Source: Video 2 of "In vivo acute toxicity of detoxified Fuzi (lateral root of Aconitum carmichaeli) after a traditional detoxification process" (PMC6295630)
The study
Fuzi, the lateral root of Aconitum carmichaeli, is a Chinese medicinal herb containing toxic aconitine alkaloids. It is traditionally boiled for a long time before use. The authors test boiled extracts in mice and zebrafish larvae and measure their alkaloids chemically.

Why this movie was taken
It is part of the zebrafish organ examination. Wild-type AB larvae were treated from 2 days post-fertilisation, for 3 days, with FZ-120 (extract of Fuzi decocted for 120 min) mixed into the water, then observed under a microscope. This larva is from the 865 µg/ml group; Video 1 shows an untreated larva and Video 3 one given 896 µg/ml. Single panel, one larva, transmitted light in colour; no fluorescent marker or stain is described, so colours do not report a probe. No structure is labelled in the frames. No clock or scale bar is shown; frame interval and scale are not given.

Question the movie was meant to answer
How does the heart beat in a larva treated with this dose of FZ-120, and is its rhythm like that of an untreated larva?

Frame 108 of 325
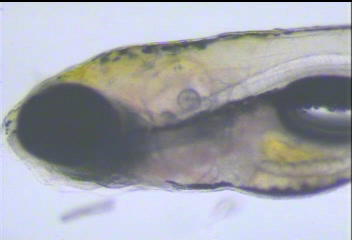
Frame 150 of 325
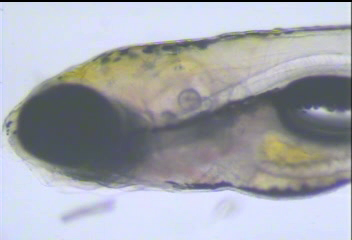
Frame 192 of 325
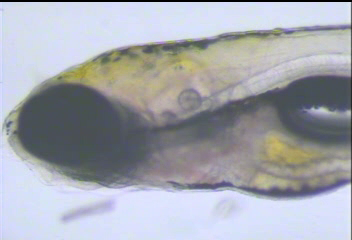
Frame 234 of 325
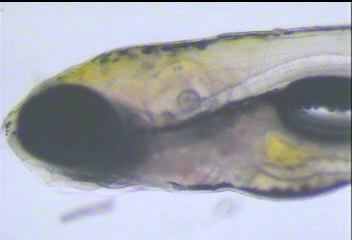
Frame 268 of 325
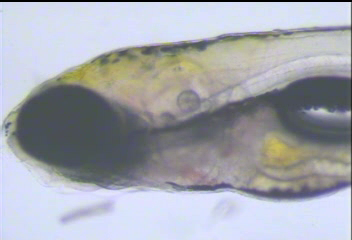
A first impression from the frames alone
The atrium stays full through the dropped beat, so the pause starts at or above the atrium. Frames (frame-by-frame notes): after a weak filling the atrium refills and holds its blood, no outflow pulse follows, and the next beat comes after about 1.8 usual cycles. The sheets sample this sparsely, but the atrium is tinted at 195 and the ventricle is strongly filled at 204. Knowledge: aconitine is best known for sodium-channel-driven extra beats, and in simple atrioventricular block the atrium would keep emptying on time. Inference: sinus pause, exit block before the atrium, or vagal inhibition. The authors report arrhythmia, but the background does not say which chamber fails. According to the earlier summary, Video 3 shows a similar gap and Video 1 none.

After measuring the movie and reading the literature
Skipped heartbeat: the upper chamber also misses
In films of two fish larvae kept in a boiled Fuzi extract, the single long heart pause in each is shared by both chambers: the upper chamber fills and makes no squeeze we could detect for about two beat lengths, so the usual kind of block between the chambers does not fit.

What these films cannot test comes first: there is no voltage or calcium signal, no atropine and no unselected larvae, so the mechanism and the extract's part in it stay open. What can be tested is which chamber fails.

If a beat were lost between atrium and ventricle, the atrium would still empty on time. I followed the brightness of both chambers after removing the encoder's duplicate frames. In the main movie 1 of 43 intervals is long: 1.89 cycles, frames 190-204. The atrium stays full at 194-201 while the ventricle fills gradually. Frames in the gap are not frozen. In Video 3, the other treated larva, 1 of 55 intervals is long (2.07 cycles, frames 154-166) and looks the same. In Video 1, untreated, none of 50 exceeds 1.07.

A template of normal atrial emptying finds nothing above noise in either gap. When scaled real beats were added to the gaps, 94 % were found at 30 % size in the main movie and at 20 % in Video 3; weaker contractions could hide. Small dips at 195-199 in the main movie leave that door open. All 44 and 56 atrial beats have a ventricular partner. Atrioventricular block is therefore unlikely in 2 of 2 pauses, which supports the first reader's central point. The reader's 'weak filling' before the pause holds for the ventricle in the main movie only.

Above the ventricle the picture is mixed. Gaps near two cycles allow exit block. Slow beats after each pause and scattered mild delays, absent in the one control, point to uneven impulse formation. But Video 3 also has 13 short intervals of 55, against simple slowing. Sampling is only 5-6 frames per beat.

The authors mark arrhythmia at 6 s and 5 s, very likely these pauses, and count 1/30, 1/30 and 3/30 larvae in Figure 4, without naming a chamber in what I read. Pooled, 5 of 90 against 0 of 30 does not separate from chance (p = 0.33). Sinoatrial pauses are known in zebrafish embryos, in 2.7 % at 5 days in one screen with a stricter cut-off. Human aconite poisoning includes sinus bradycardia; zebrafish aconitine papers report fast or irregular hearts.

So the pause is real and the atrium shares it. This refines an arrhythmia already reported, in two chosen larvae: a new case of a known kind.

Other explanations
1) Atrioventricular block: needs on-time atrial emptying. None detected in 2 of 2 pauses, with the stated sensitivity. About 3 %.
2) Type II exit block: predicts a gap of exactly two cycles. 1.89 and 2.07 allow it, and the main-movie phase fit (later beats at 0.98-1.13 of a cycle on the old grid) allows it; Video 3 fits (0.22-0.70) are too poor to decide. Scattered delays and slow beats after the pause count against a pure form. About 22 %.
3) Type I exit block: predicts shortening intervals before the pause; main 5.63, 5.62, 6.07, 5.95, 5.83, 5.78 and Video 3 4.79, 4.21, 4.36, 4.67, 5.18 do not shorten steadily. About 3 %.
4) Feeble or hidden atrial beat: small changes at 195-199 in the main movie are within or near noise. In Video 3 the due moment (158-159) shows 0.38 grey levels, noise 0.46, template 0.06; the box measure there reads 3.9 of a median 14.1, but its window takes in the preceding filling. Early passive ventricular filling could drain the atrium a little. Not excluded below 20-30 % of a beat. About 9 %.
5) Vagal pause: no frame-to-frame head shift above 0.3 px, but a vagal pause needs no movement. Untested; part of the impulse-formation share.
6) Frozen or spliced frames: excluded in the main pause. One extra near-duplicate, frame 318, is far from it.
7) Background variation, not the extract: larvae were chosen for arrhythmia. The paper's own counts, 5 of 90 at 288-896 ug/ml against a blank control cell read as 0 of 30, do not separate (Fisher p = 0.33). Sinoatrial pauses occur in 2.7 % of 5-day embryos in one CRISPR screen. Compatible with the data.

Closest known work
Nearest: PMC7367351 (opened in passages). Zebrafish embryos whose atrium stops contracting (sinoatrial pause, over 3 median intervals) in 10.3 % at 2 dpf and 2.7 % at 5 dpf, with higher odds of pauses or arrests with hcn4 mutation at 2 dpf. Same: the atrium itself pauses. Different: mutants, not a plant extract, and a longer cut-off that the present 1.9-2.1-interval pauses would not meet. Left as new: the chamber reading of the pauses in this paper's two Fuzi movies.
Others opened in passages: PMC9642998 (sinus arrest by ECG in zebrafish mutants, 1 of 20 wild type); PMC7327619 (aconitine in zebrafish: faster heart, later 'ventricular arrest or an irregular heartbeat'); PMC8097150 (aconitine: faster heart, lower ejection fraction); PMC4179150 (human aconite poisoning with sinus bradycardia and atrioventricular block); PMC12482442 (vagal activation by aconitine and sinus bradycardia); PMC9618827 (Fuzi review, no sinoatrial pause found as toxic effect with the words searched). Abstract only: PMC6243390 (terfenadine, atrioventricular block in zebrafish).

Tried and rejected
Frame duplication, splice or body movement as cause. Threshold-crossing beat times, biased by slow ventricular filling in the gap, replaced by atrial-emptying times. Phase-locking test for exit block: not decisive. Early beat before the pause: last interval 5.78 against a median of 5.85 in the main movie and 5.18 against 4.77 in Video 3, so not early. Weak filling as a general trigger: the Video 3 beat before the pause filled normally (14.5; median 12.95). My first bound of 15 % on a hidden atrial contraction: too strict, replaced by 30 % (main) and 20 % (Video 3) after the injection test. 'Slowed pacemaker' as a full account: short intervals in Video 3 speak against it.

